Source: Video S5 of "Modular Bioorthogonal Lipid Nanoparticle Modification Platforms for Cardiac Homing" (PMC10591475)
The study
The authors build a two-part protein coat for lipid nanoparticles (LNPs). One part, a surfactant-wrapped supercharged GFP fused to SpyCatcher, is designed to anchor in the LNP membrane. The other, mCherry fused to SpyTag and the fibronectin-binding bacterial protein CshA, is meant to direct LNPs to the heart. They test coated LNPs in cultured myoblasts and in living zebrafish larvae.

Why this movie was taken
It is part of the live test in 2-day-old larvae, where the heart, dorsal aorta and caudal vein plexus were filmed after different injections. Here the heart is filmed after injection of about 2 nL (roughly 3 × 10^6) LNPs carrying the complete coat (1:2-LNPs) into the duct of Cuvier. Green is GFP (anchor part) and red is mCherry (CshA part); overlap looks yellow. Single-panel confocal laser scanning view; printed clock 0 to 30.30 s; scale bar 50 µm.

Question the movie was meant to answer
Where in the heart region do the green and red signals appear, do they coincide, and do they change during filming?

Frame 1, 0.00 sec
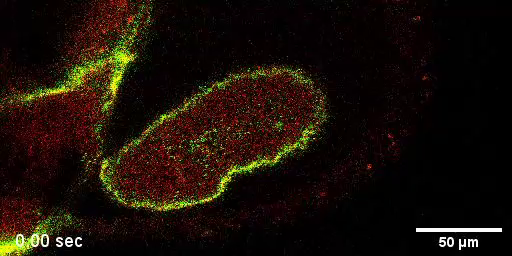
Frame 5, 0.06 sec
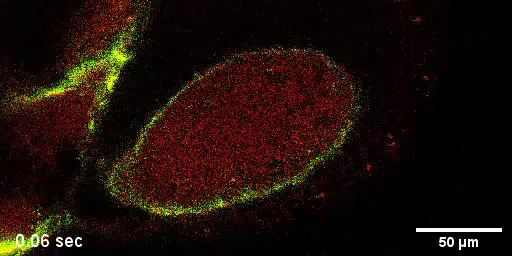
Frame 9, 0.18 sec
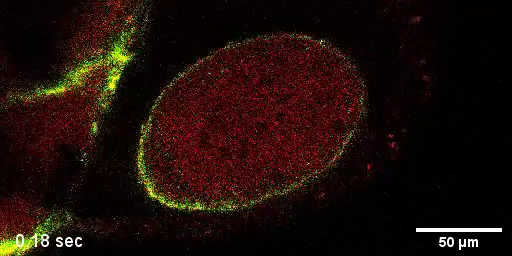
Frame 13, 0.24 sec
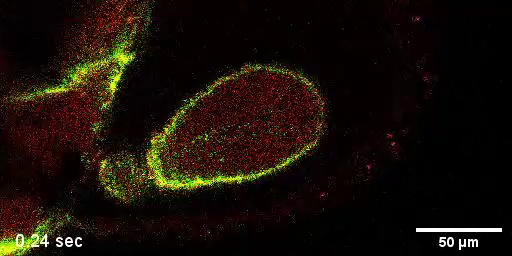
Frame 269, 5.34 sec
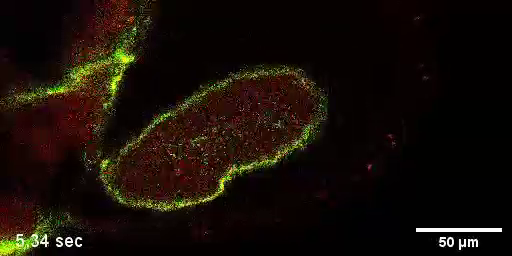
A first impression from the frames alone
The two coat parts divide differently: blood is mostly mCherry, wall carries both. Frames: at every filling the lumen carries mostly mCherry, while rim and neighbouring borders carry both labels. The blood signal recovers each beat and hardly fades. The notes report a nearly dark mCherry lumen in a GFP-only heart, arguing against background. Inference: a circulating pool of CshA part without its GFP anchor may exist because of excess ligand, incomplete SpyTag coupling or cleavage. Selective loss of GFP signal or unequal detector gains could also contribute. If the part circulates free, CshA could also reach tissue without the particle.

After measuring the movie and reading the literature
Loose red targeting protein may circulate without anchor
In one filmed fish heart the lining carries both halves of the nanoparticle coat, but the blood shows only the red, heart-targeting half, probably leftover protein that never joined its green anchor, so red light in the blood need not mark particles.

What could not be tested comes first: no gel of the injected mix or of blood, no lipid dye, no calibrated gains, and no movie of the free-2 heart. The split between wall and blood is seen; its cause is inferred.

The coat was built so that green (anchor) and red (CshA-mCherry) travel together. On the beating chamber's rim they do: wall green/red exceeds that of blood in 507 of 507 decoded frames of this one heart (0.87 against 0.22).

The faint green in blood is mostly a video artefact. Noisy red, passed through colour compression, yields equal false green and blue. In the filled chamber red is 65, green 10.6 and blue 10.3, leaving 0.3 levels for GFP where the wall's composition predicts roughly 24-50. A single gain factor cannot make two places in one image differ so much, but a raised black level could conceal weak GFP: green is clipped more than red.

Over 30 s, red in filled frames fell by 8% while both wall colours fell by 37%. This suits replaced blood and fixed wall protein, though equal loss of both colours also suits focus drift. In contracted frames lumen red fell 27% and green/red rose to 0.5, probably wall light, not tested.

Controls are single movies. The 1:2 aorta also shows diffuse red without detectable GFP, with cell-sized shadows: 2 of 2 movies for this coat. The 1:3 heart, lacking CshA, has equally red blood, but also a small green excess (3.5) and granules. The GFP-only heart shows no red beyond artefact and visible green. Free mCherry fusions fill plasma similarly.

The simplest source is uncoupled ligand. Coupling reaches about 80% and 60%; unbound protein is removed only 'if required'; fish methods mention no clean-up. For a minority product to dominate blood, coupled material must have left it. Proteolysis remains possible.

Figure 6a,b shows the red lumens; the text I read discusses wall colocalization and unreacted anchor, not free red partner in LNP fish. That labels can part from particles is established (PMC11936020), so this is a new case of a known kind.

The first reader's observation stands; a free CshA pool is plausible; tissue delivery by it is not shown. One still of a free-2 heart has no evident rim. Deciding tests: gel of the injectate, repeat after size-exclusion clean-up, and a lipid dye.

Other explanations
1. Display floor or gain hides GFP (15% alone). Against: the same frames show wall G/R 0.45-0.8, and one gain factor cannot make places differ. For: an offset can remove weak diffuse green, and clipping is heavier in green; settings unknown.
2. Cleavage in blood leaving mCherry pieces (10%). The bond is described as irreversible, so uncoupling is unlikely; proteolysis is untested.
3. Selective loss of GFP fluorescence in blood (5%). Against: GFP stays visible in 1-LNP blood (1 movie).
4. Red autofluorescence or GFP bleed-through (2%). Against: S11 R-B -0.2; but another fish, possibly other settings.
5. Red marks intact LNPs (2%). Against: these should carry GFP; red is mostly diffuse. A few moving red spots in S6 have little green (peaks >40: 0.64 per frame, median green 10); identity untested. Rare S6 green peaks (0.33 per frame >20) do coincide with red (25.8), so a few two-colour particles may be present.
6. Compression creates the red lumen (1%). Against: it makes false green and blue, and hides how little GFP there is.
Different clearance of coupled and free protein is not a rival but is required by the best explanation; untested.

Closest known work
Nearest opened outside paper: PMC11936020 (passages): dual-labelled liposomes show one label can leave its particle, so only coincident labels mark a particle. Same principle; differs by lipid dyes, serum and cultured cells. What is left as new: the split of anchor and ligand between wall and blood in one published zebrafish data set.
PMC10591475 (source, opened): shows the images and coupling yields, does not draw the blood-versus-wall conclusion.
PMC10059031 (opening of abstract only): label release from dual-labelled nanoparticles in vivo. Different particle and label.
PMC8399891 (opening of abstract only): dye leakage misleads biodistribution of PLGA particles.
PMC7371701 (opening of abstract only): in zebrafish neutral liposomes circulate, cationic ones adsorb to endothelium; relevant to possible separation.
A SpyTag/SpyCatcher search returned no report of free ligand in zebrafish blood among its eight hits; that is not proof of absence.

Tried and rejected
Raw lumen G/R of 0.19 as real GFP: rejected, blue is equally high and simulation reproduces it. Pixel-wise red-green correlation as colocalization: rejected, a GFP-free movie also gives 0.41 through compression. Contracted-frame ratios: set aside as probably wall-contaminated, but reported. Blood concentration from free-protein movies: not done, display scaling unknown. Variance/mean as gain calibration: not used, compression alters it. Spot counts in hearts: noise, cell edges and wall dominate. Free-2 heart: not measurable, file 14 proved to be a vessel.

